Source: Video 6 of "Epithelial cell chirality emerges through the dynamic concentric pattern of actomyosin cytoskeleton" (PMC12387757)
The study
The authors culture isolated Caco-2 cells (human colorectal carcinoma epithelial line) on collagen-coated glass, film their internal organisation, and use drugs, gene knockdown and a physical model to ask how the actin and myosin cytoskeleton relates to left-right asymmetric behaviour of a single cell.

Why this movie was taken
It shows living actin under SMIFH2 (40 µM), a drug used as a formin inhibitor (formins promote actin polymerisation) but not strictly specific for formins. The cell expresses Lifeact-mEmerald, which labels F-actin (grey; brighter means more F-actin). Images are from lattice light-sheet microscopy, with planes 200 nm apart, each stack flattened into one maximum intensity projection, so upper (dorsal) and lower (ventral) actin are overlaid. Single panel. The printed clock runs from 0.00 to 24.08 min over 59 frames, about 25 s per frame (the Methods give 14.8 s for this imaging in general). Scale bar 10 µm.

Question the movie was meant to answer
How is F-actin arranged in different regions of a treated cell, and how, if at all, do these structures move over time?

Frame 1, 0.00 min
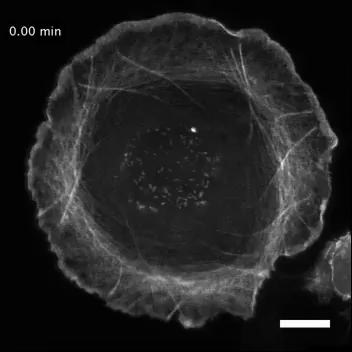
This is a single Caco-2 cell, spread to a disc about 60 µm across, whose actin cytoskeleton is organised in concentric zones. In spread cells generally, Arp2/3-driven polymerisation pushes out the lamellipodium, formins elongate radial fibres from adhesions, and myosin II gathers filaments into contractile transverse arcs that move inward. In other cell types, formin-dependent radial fibres can tilt to one side and make the whole network swirl with a handedness. SMIFH2 tests which structures and movements persist when formins are impaired, but it can also inhibit myosins, so any loss of motion could have either cause.

Here, Lifeact shows a nearly continuous rim of F-actin, so the cell still maintains an edge network, except at a notch facing the neighbouring cell, where the lamella is narrow or withdrawn. Inside it lies a meshwork, bounded by dense circumferential bundles that form a polygonal ring and are probably under tension. Radial fibres are few, uneven and variously angled rather than a regular array; without an untreated cell, I cannot attribute that to the drug. The centre is actin-poor apart from short dots and rods, probably dorsal microvilli, though projection hides their height. Whether anything flows or rotates cannot be judged from one frame.

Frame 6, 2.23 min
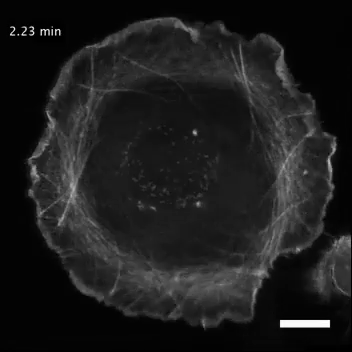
The cell's outer actin network is turning over vigorously while its inner scaffold moves far more slowly. The lamellipodium flanking the upper right of the cell has folded into a thick F-actin band and withdrawn by roughly 2–3 µm, leaving fine spikes that are probably retraction fibres. This retraction has brought the edge back to the outer ends of two radial fibres, where it now forms a step beside lamella that remains extended. The fibre ends barely moved, so adhesions probably anchor them and limit local retraction. At the top, a fold opened a gap in the rim and its free end ran roughly 9 µm counterclockwise as lamella refilled behind it, so collapse and repair can travel along the edge. The left edge also buckled inward. Local loss of adhesion, reduced polymerisation or contraction could each start such ruffling.

The main radial fibres keep nearly the same positions, but the central dots have already turned about 3° clockwise as displayed. That moves them by only about 0.4 µm, so the turn is slow and easily missed. The general dimming and softer inner arcs may reflect bleaching or focus rather than F-actin loss.

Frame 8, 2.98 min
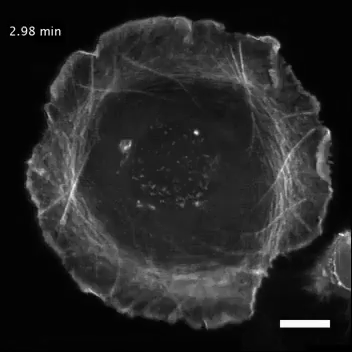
The cell is cycling its lamellipodium through folding and renewed protrusion, with neighbouring edge segments out of step. At the upper right, the F-actin fold has moved about 1 µm further inward while a thin new sheet has pushed out beyond it by roughly 2–3 µm. Edge polymerisation, presumably Arp2/3-driven, can therefore restart quickly under the drug. The next segment clockwise now folds inward, leaving short spikes, whereas the left edge has flattened and spread again. At the upper left, a step has formed beside a radial fibre's outer end, supporting the idea that adhesions there separate edge domains.

A ring-like F-actin patch has appeared above or beside the central dots, faint at first and then bright within about half a minute. It could be a dorsal ruffle, macropinocytic cup or bleb; the projection cannot distinguish these.

The main fibres have barely moved. The central dots continue their slow clockwise turn, but less than a minute adds only about 1°, close to the limit of what can be seen. The arcs are bright and sharp again, making bleaching an unlikely cause of the earlier dimming.

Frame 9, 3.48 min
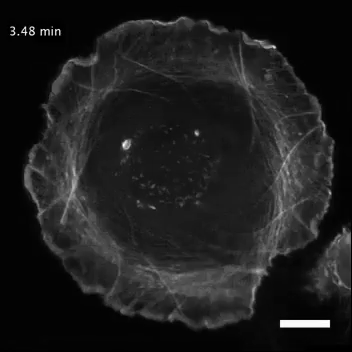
The cell has dismantled its two large lamellipodial folds on the right side and restored thin lamella there within about 30 s. At the upper right, the thick F-actin band has gone except for a faint patch, and the sheet that pushed out beyond it is now a smooth, continuous rim. The next fold clockwise has faded to a weak oval behind a thin edge. The folded actin probably depolymerised, perhaps with cofilin's help, although the ruffles may also have flattened. Either way, ruffle turnover and edge repair remain fast under SMIFH2. The gap at the top has closed too, while the upper-left segment beside its radial fibre has withdrawn about 2 µm, so neighbouring segments remain out of step.

The ring-like patch has tightened into a compact, bright loop about 2 µm across, which fits a closing macropinocytic cup but does not exclude a bleb.

The main radial fibres hold position. The central dots, compared with the start, have now turned between 4° and 5° clockwise, so the interior is drifting round slowly beneath the fast edge. The arcs look soft again, so this repeated flicker is not evidence of F-actin loss.

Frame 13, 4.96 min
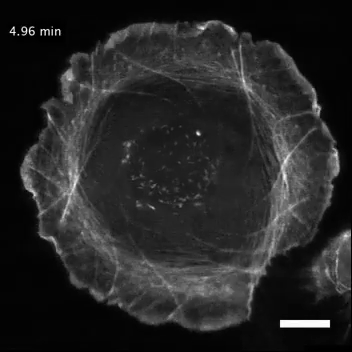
The cell has stripped most of the F-actin from the ring-like structure beside the central dots. The loop held at 3.72 min, was breaking up by 4.22 min and is now a pair of faint specks. This assembly and loss within about two minutes fits a macropinocytic cup shedding its coat after closure, but a bleb or dorsal ruffle that collapsed remains possible. The neighbouring compact spot persists, so the loss is local rather than bleaching.

At the edge, protrusion and withdrawal still alternate by segment. The upper-left lamellipodium has folded into bright clumps and pulled back by about 2–3 µm. On the right, the sheet has advanced by roughly 1 µm and now extends past the radial fibre's outer end, while a small ruffle has formed at the neighbouring fibre's tip. Those fibres probably still anchor borders between edge domains.

The right fibre now meets the circumferential bundle at a brighter, more angled junction, perhaps reflecting local tension. Elsewhere the scaffold largely holds position, but the central dots have turned about 6° clockwise in 5 min, a little over 1° per minute.

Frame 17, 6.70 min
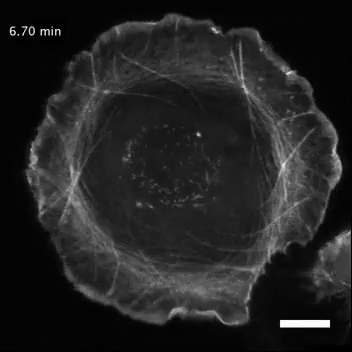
The cell's protrusion cycle again shifts along the edge as well as in and out. At the upper right, the lamellipodium folded beside a radial fibre's outer end, then a thin sheet regrew there while folding continued in the stretch farther from the fibre, toward the top of the cell. The fold thus shifted several micrometres in under two minutes. This may be a lateral wave of polymerisation and retraction, as in other spreading cells, although separate neighbouring folds would look similar.

The bottom lamellipodium folded into a bright F-actin rim and withdrew about 3 µm, while the left edge spread, folded and pulled back by about 2 µm. Meanwhile, the upper-left segment regrew and the top advanced. The outer part of a bottom fibre became hard to follow as its segment retracted, perhaps because its adhesion weakened.

The right fibre's junction has dimmed again, weakening my tension reading. The outer tips of the thick fibres stay put, but some inner ends are moving: since the start, the steep upper-left fibre has tilted by roughly 14° and the right one by about 6°, both carrying their inner ends clockwise around the cell. The central dots have turned 7–8° the same way. The fast edge therefore sits on a slowly turning interior.

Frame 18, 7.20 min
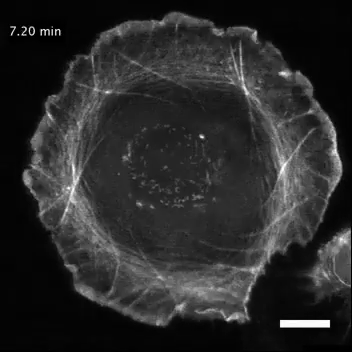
The cell keeps passing retraction along its edge, and this interval strengthens the case for lateral spread. At the upper right, a sheet has regrown by roughly 1–2 µm over most of the stretch that was folded, while folding has appeared at the adjoining corner, still farther toward the top. At the bottom, the F-actin fold now reaches the corner beside the notch, which was smooth 30 s earlier and has crumpled inward by about 1 µm. Polymerisation or adhesion failing in one segment may destabilise the next, though independent folds remain possible.

On the left, the folded edge has partly spread again and pushed out a rounded, F-actin-rich lobe by about 1–1.5 µm, while the lower-left margin has withdrawn and begun to fold.

The left fibre junction looks brighter, but the arcs sharpened too, so this need not mean F-actin gain. The central dots turned about another 1° clockwise and shifted by about 0.2 µm toward the right side of the cell, while the main fibres largely stayed.

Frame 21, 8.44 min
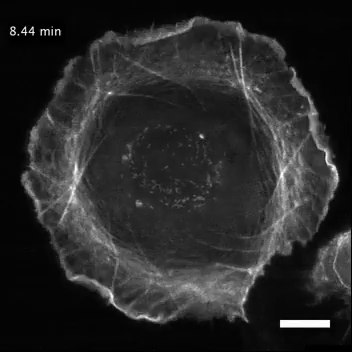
The cell has started a new round of synchronised-looking but separate retractions, and these are spreading without a shared direction. On the right, the lamellipodium folded into a dense F-actin band and withdrew by roughly 2–4 µm, until it reached the outer ends of two radial fibres. Folding was clear near the lower of these by 7.94 min, then extended past both toward the top. At the upper left, a fold instead recovered first at its left end and persisted toward the top, clockwise. Lateral spread, if real, therefore shows no consistent handedness so far. The lower-left edge also withdrew to a fibre's outer end, again suggesting that adhesions there limit retraction.

Meanwhile, the bottom edge has cleared its fold and filled its gap with a thin, feathery sheet, and the upper-right corner has advanced by about 1–2 µm, so polymerisation still repairs the edge quickly.

The fibre tips largely hold position, but the interior does not. The bright upper-left junction has crept about 1 µm since 4.96 min, mainly inward and partly clockwise, and the central dots have turned between 9° and 10° clockwise since the start.

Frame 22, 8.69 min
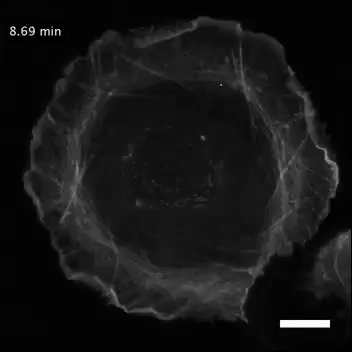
The cell is still in the retraction phase begun before 8.44 min, and in these 15 s it has changed little beyond its edge. At the upper right, the F-actin fold has moved inward by roughly 1 µm or less beside the two radial fibres, while faint, ragged material now lies outside it, either a new sheet starting or retraction fibres. Farther clockwise, the fold has barely moved. The bottom-left rim has pulled in by about 1 µm, and the left lobe slightly. The upper-left fold persists with a dim fringe beyond it, so repair there may be starting. Turnover is thus still local, with no common direction.

The whole field dims together, including the neighbouring cell, so the fainter arcs and microvillus-like dots, and the lost inner ends of the curved fibres, cannot be read as depolymerisation. The main fibres, their junctions and the polygonal corners that remain visible hold position, but a dim 15 s interval is too short to judge whether the dots' slow clockwise turn continued.

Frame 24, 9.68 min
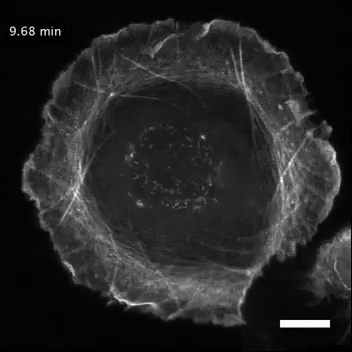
The cell has moved into its repair phase: several edge segments have rebuilt lamellipodium outside their old folds, leaving the folded F-actin stranded behind the new edge. At the upper left, a sheet has grown about 4 µm beyond the fold, which has broken in two, with the remaining pieces toward the top. Beside the two right fibres, the fold has collapsed into an irregular patch about 3 µm inside the edge. The ragged material outside it has grown into small lobes, favouring new protrusion over retraction fibres. These stranded folds are probably ruffles being swept rearward and disassembled. At the bottom left, the fold cleared first on its left side and persists toward the bottom, counterclockwise, opposite to the upper-left fold, so there is still no shared handedness at the edge. Meanwhile, the left edge has folded and withdrawn about 2 µm, and the upper-right corner is starting to fold.

The arcs, curved fibres and central dots are sharp again, confirming that their fading was not depolymerisation. The dots have turned only about 0.5° since 8.44 min but shifted about 0.3 µm toward the right side, and the upper-left junction has crept another 0.5 µm, mainly inward.

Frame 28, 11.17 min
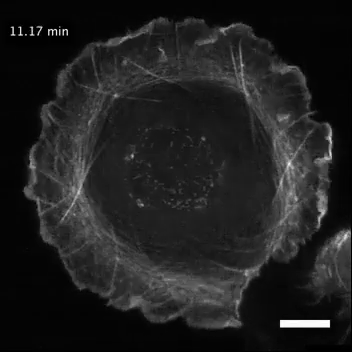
The cell is clearing its old folds while the lamellipodium it had kept extended on the right now collapses. There, F-actin thickened at the middle of a smooth edge by 10.43 min, then folding spread both ways; the edge pulled back by about 2–3 µm and broke at a sharp step. No thick radial fibre ends at this step, so such adhesions cannot explain every domain border.

Beside the two right fibres, the small lobes have merged into a continuous sheet, while the stranded fold shrank and moved inward by about 3 µm, baring the upper fibre out to its edge spike. This supports a ruffle swept rearward over the fibre and disassembled. The upper-left remnant is shrinking too. Beside the central dots, the remnant of the ring-like patch brightened again to a compact spot around 10.4 min, so that site was not fully stripped of F-actin.

The fibre junction at the upper-left polygon corner crept almost 1 µm, about as much clockwise as inward, and the left fibre's inner end swung inward by about 5°. Residual myosin contraction may pull them. The dots added about 0.5° to their clockwise turn and shifted about 0.3 µm toward the right side.

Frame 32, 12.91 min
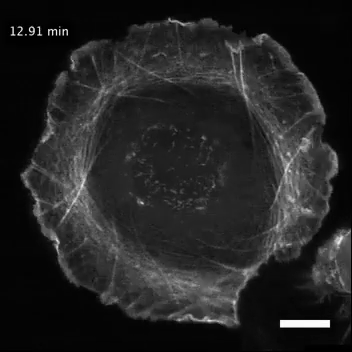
The cell is sweeping stranded ruffles across its lamella while rebuilding the edge behind them. On the right, the collapsing F-actin fold moved about 5 µm in 1.74 min, roughly 3.5 µm inward and 3 µm counterclockwise along the margin, and compacted into a patch over the outer part of a radial fibre, as a new sheet pushed out beyond it. The older remnant beside the next fibre drifted about 2.5 µm inward, paused at the circumferential bundle and was gone by 12.91 min. The meshwork around these ruffles creeps inward far more slowly, by roughly 0.1 µm per minute, so they are more likely travelling as dorsal ruffles than carried by retrograde flow, before disassembling or merging near the arcs.

At the upper right, the edge withdrew by about 3 µm to the tips of the paired fibres, where F-actin now bridges them, further support for anchoring there. The adjoining corner advanced by about 2 µm into a smooth rim, while the bottom edge began folding.

The upper-left junction's bright spot faded but kept creeping, by about 0.8 µm, now mostly clockwise. The central dots turned about another 0.5° the same way and shifted about 0.2 µm toward the right side.

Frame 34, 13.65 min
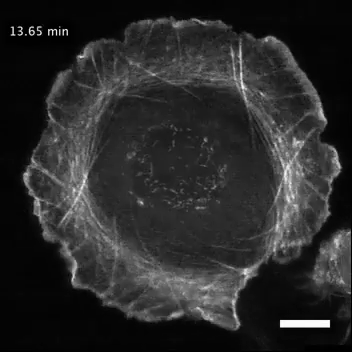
The cell has begun another retraction at its lower-left edge, and this one spreads along the margin. F-actin first thickened near the left, and the brightest part of the fold then shifted several micrometres toward the bottom, counterclockwise, as the edge withdrew about 2 µm. This fits a laterally travelling loss of protrusion or adhesion better than one static collapse, but earlier folds went both ways, so it does not establish handedness.

Elsewhere the cell is repairing. The bottom fold split by 13.40 min and a thin sheet extended beyond its notch-side part, with the corner advancing about 1 µm. F-actin bridging the paired upper-right fibres faded as lamella refilled around them. Over the right fibre, the stranded ruffle dimmed and moved inward by about 1 µm, and a patch lower on that side vanished, continuing the inward clearance.

The thick fibres' outer tips hold position, while the central dots turned about another 1° clockwise, opposite to the lower-left fold's run. Edge waves and the slow central turn therefore need not share a direction.

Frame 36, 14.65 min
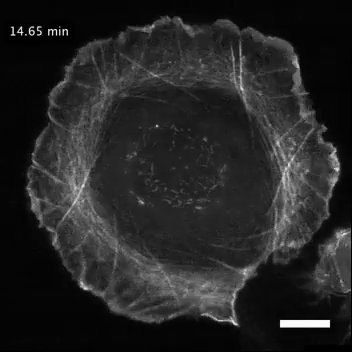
The cell has set off another lamellipodial collapse at the upper right, and the collapse spreads along the edge from an anchored border. By 14.15 min, F-actin had thickened into a fold beside a radial fibre's outer end. By 14.65 min folding reached several micrometres farther toward the top, counterclockwise, and the edge had withdrawn by roughly 2–3 µm. A thin radial fibre now sticks out past the retreated margin, as expected if its tip stays adhered while the sheet loses support. The lower-left fold also shifted a little farther toward the bottom, again counterclockwise. Given the earlier clockwise and two-way cases, this is suggestive at most.

Elsewhere, the upper-left step has filled with lamella, and a new lobe has advanced about 1–1.5 µm beside the paired fibres. The left margin has pulled back to a fibre's outer end. The ruffle stranded over the right fibre was gone by 14.15 min, completing its disassembly or merger with the arcs.

The main fibre junctions and central dots barely moved in this minute. The dots' turn so far has been clockwise, so any counterclockwise bias at the edge is not shared by the inner network.

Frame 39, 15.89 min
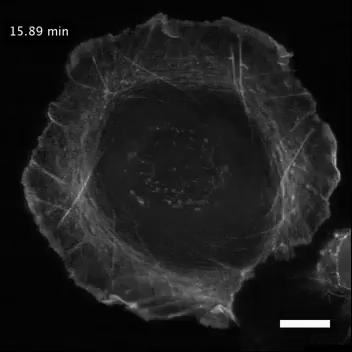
The cell is carrying its collapses along the margin with repair close behind, which strengthens the case for travelling waves. At the upper right, the F-actin fold shifted about 5 µm counterclockwise toward the paired fibres, while lamella refilled first on the trailing side, out to the fibre that had been left protruding. The lower-left fold moved several micrometres counterclockwise, leaving a smooth edge behind. Delayed recovery of polymerisation or adhesion after local collapse would probably produce this order. Two matching directions now hint at a bias, but earlier folds went both ways.

Elsewhere, the upper-left margin folded and withdrew about 2 µm, leaving a step beside a fold that lies clockwise of the retreat. At the notch corner, a lobe advanced about 2 µm beyond its fold, and lamella also filled the gap between the right fibres.

The upper-left junction may have crept further inward, by under 1 µm. The central dots turned about another 1° clockwise, bringing the total to about 13°, again opposite to the edge runs.

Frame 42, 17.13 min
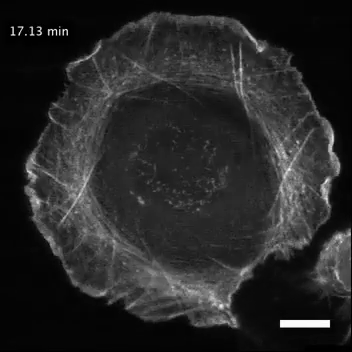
The cell has carried the upper-right collapse farther counterclockwise while rebuilding behind it, the clearest travelling case so far. The F-actin fold shifted another 5 µm or so, reaching the stretch outside the paired fibres, and a ragged new sheet followed on its trailing side. The lower-left fold moved slightly counterclockwise but then dispersed, leaving a spiky edge, so such waves can die out. Two runs still do not establish a bias.

New collapses began elsewhere. The upper-left sheet folded and withdrew about 3 µm, to near a fibre's outer end. On the right, the smooth edge broke into scalloped lobes, and the left edge crumpled. The top gap refilled as its stranded fold disappeared.

Near the right edge, one thin radial fibre faded while a separate one became clearer, suggesting that slender fibres may turn over under SMIFH2. The thick fibres and central dots barely moved in this interval, but since the start the dots have turned about 14° clockwise and shifted about 1.5 µm toward the right side of the cell.

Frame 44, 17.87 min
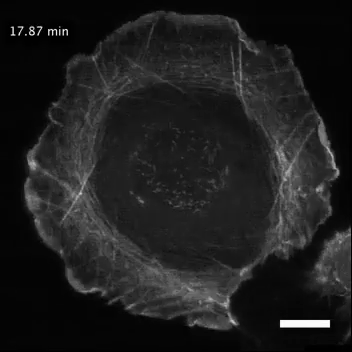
The cell is pulling in several edge segments at once, and its radial fibres again appear to set where they stop. The upper-right F-actin fold hardly advanced counterclockwise; instead the margin beside it withdrew by about 2 µm, until it met the outer end of the right-hand paired fibre. This may mean the travelling collapse is stalling at adhesions there. Behind it, the ragged sheet filled in and advanced by about 1 µm.

On the right, the scalloped lobes stayed out until 17.38 min, then flattened within about 30 s into a dense, straighter F-actin band. Withdrawal, up to about 2 µm, was greatest near a fibre's outer end; just clockwise, a ruffle moved inward and dimmed as thin lamella filled outside it. The upper-left sheet partly regrew, leaving a step at its fibre, and the crumpled left edge spread into rounded lobes.

The thick fibres and central dots hold position without swirl; the field-wide dimming does not indicate F-actin loss.

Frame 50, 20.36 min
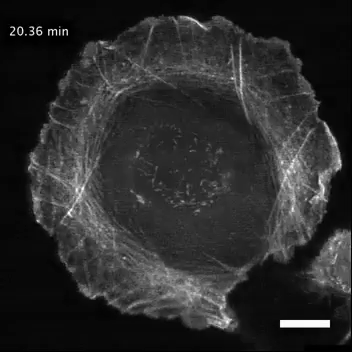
The cell is passing lamellipodial collapse both ways along its margin, so the hint of counterclockwise bias weakens. On the right, the dense F-actin fold widened, was left inward of a new sheet by 19.11 min, and faded within about a minute. The next segment clockwise then thickened, and by 20.36 min had crumpled inward by 2–3 µm at the tip of a thin radial fibre, with lamella refilling just beyond.

At the top, the fold beside the paired fibres lingered until 18.62 min; by 19.11 min it had passed them and lay several micrometres counterclockwise, while lamella refilled behind. It stays one continuous fold across this step, so the fibres' adhesions probably delayed the wave rather than stopped it. The upper-left corner advanced by about 2 µm as the left edge withdrew slightly.

The bundles at the upper-left junction now lie about 1–2 µm further inward, consistent with slow residual contraction. Central rods jostle locally, and as a group they turned about another 2° clockwise, while the thick fibres' outer tips stay fixed. The field-wide brightening is not F-actin gain.

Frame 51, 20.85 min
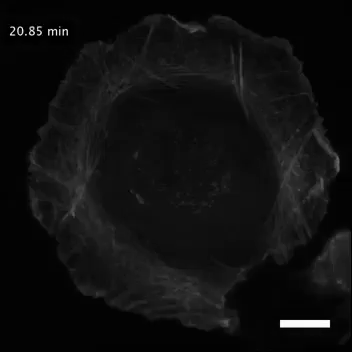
The cell is extending its top collapse counterclockwise while a fresh one starts on the right, again at a radial fibre's tip. At the top, the F-actin fold moved inward by about 1–1.5 µm and its leading end reached some 2 µm farther counterclockwise. The sheet on its trailing side, toward the paired fibres, stays extended, leaving a sharp cleft between folded and intact lamella. This fits a travelling collapse with repair behind it.

On the right, the bowed lamellipodial rim flattened into a straight, dense F-actin band within 30 s. It withdrew by up to about 2 µm beside the fibre's outer end but hardly at all farther clockwise, so protrusion or adhesion probably failed first near the fibre. Just clockwise, the earlier crumpled fold is spreading inward as thin lamella persists outside it.

The thick fibres hold position, but the central dots are too faint here to judge their slow turn. The neighbouring cell dims too, so the fading of arcs and central dots is not evidence of depolymerisation.

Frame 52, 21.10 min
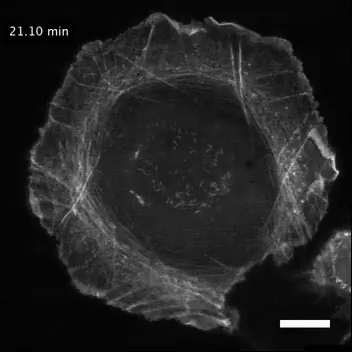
The cell is carrying the top collapse farther in both directions. Its leading end has pulled in by about 1–2 µm, leaving a pointed lobe beside the next radial fibre's outer end, where adhesions may be holding the sheet out. On the trailing side, the lamella I described as intact has drawn its margin in by about 1–1.5 µm and gathered F-actin into a dense rim, leaving a short spike at the cleft. That weakens the picture of one counterclockwise wave with stable repair behind it; the segment may be folding again, or the collapse may be spreading both ways.

On the right, the F-actin band bends inward by roughly another 1 µm beside the thin fibre's tip, while its clockwise end stays out, so retraction remains fastest near the fibre.

The arcs, crossed bundles at the left junction and central microvillus-like rods are clear again in their earlier places as the whole field brightens, confirming that they had not depolymerised. No swirl is visible, though 15 s cannot reveal slow flow.

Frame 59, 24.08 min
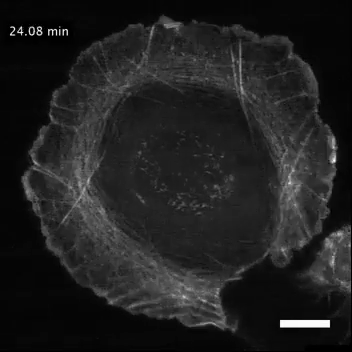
The cell ends the movie with its lamellipodium still cycling fast over a slowly turning centre. Two collapses travelled clockwise with repair behind. Outside the paired fibres, the newly folded sheet reached the upper-right corner by 22.09 min, was then left inward of new lamella, and had cleared by 23.33 min, while the fold that had run counterclockwise along the top was stranded as a shrinking patch. On the right, the band slid several micrometres clockwise as lamella regrew at the fibre's tip, but that sheet was refolding by 23.33 min. Wave direction is therefore inconsistent.

Lamella has advanced about 2 µm at the upper right and lower left, and bulges between left-side fibre tips, again fitting local anchoring. At the two corners of the notch facing the neighbour, rounded lobes with an F-actin rim stand out by 22.09 min, one about 3.5 µm across; they could be blebs or small protrusions.

The left junction lies about 1–2 µm further inward, suggesting slow contraction. The central dots turned between 1° and 2° more and shifted about 0.5 µm toward the right side, for a total of about 17° clockwise in 24 min. Without an untreated cell, formin inhibition cannot be separated from myosin effects in setting these movements.

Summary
This Caco-2 cell couples a fast, self-renewing F-actin edge to a slowly contracting ring and a slowly turning centre. Lamellipodia repeatedly fold, withdraw 2–4 µm and regrow outside the old fold. Between 11.17 and 12.91 min one ruffle moved about 5 µm, roughly 3.5 µm inward and 3 µm counterclockwise. Collapses travelled along the margin both ways, often starting or pausing at radial-fibre tips. The longest ran counterclockwise for about 35 µm (14.15 to about 21.6 min); later ones ran clockwise (21.10–24.08 min), and no net direction is established. The tips of thick fibres stayed fixed, as expected if adhered.

The polygonal ring's left and upper-left junctions moved inward by 2–3 µm, probably through residual contraction, and the upper-left one also moved about 2 µm clockwise (4.96–13.65 min). The central dots, probably dorsal microvilli, shifted about 2.5 µm toward the right side of the cell. They also turned about 17° clockwise as displayed in 24 min, at about 1.1° per minute until 6.70 min and about 0.6° per minute afterwards.

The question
Partly answered. F-actin forms a ruffling rim, a lamellar meshwork with sparse radial fibres, circumferential bundles bounding an actin-poor interior, and central dots. The rim cycles, ruffles and some bundles move inward, and the dots turn clockwise. This turn is confined to the interior: the lamella shows no comparable coherent rotation. In another SMIFH2-treated cell of the study, two marked pieces of debris also circle clockwise, one by more than 100° in about 22 min, so clockwise circulation persists under the drug at very different speeds. Projection hides the dots' height and any slow ventral flow. With no matched untreated cell, the movie cannot show what SMIFH2 altered. The drug also inhibits myosin retrograde flow and lowers traction in other cells [PMC8121067], so formin and myosin effects cannot be separated.

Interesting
1. The margin facing the neighbour retreated steadily, by about 6.5 µm in all, until a bundle bordered the notch (0.00 to 24.08 min). Contact-induced repulsion or local adhesion loss could explain this. The retreat is clear, its cause is not. Test: compare isolated and paired cells while imaging paxillin.

2. Several fibres tilted around fixed outer tips: the steep upper-left one by about 40°, the right one by about 20° and the left one by about 15°. The first two carried their inner ends clockwise around the cell and the left one mainly inward, while the paired fibres tilted about 10° the other way. Flow of the ring could drag the inner ends while adhesions hold the tips, but a single handedness does not fit all fibres. I am fairly sure of the tilts, less of the mechanism, since junctions may have re-formed. Test: sever fibres by laser and track myosin and paxillin.

3. A radial fibre near the top, not evident at 0.00 min, is a thin trace by about 6.70 min and strong by 24.08 min. Formin inhibition may be incomplete, or existing filaments may have bundled; a change in focus is possible. I am moderately sure it is new. Test: image single planes, with formin knockdown and drug washout.

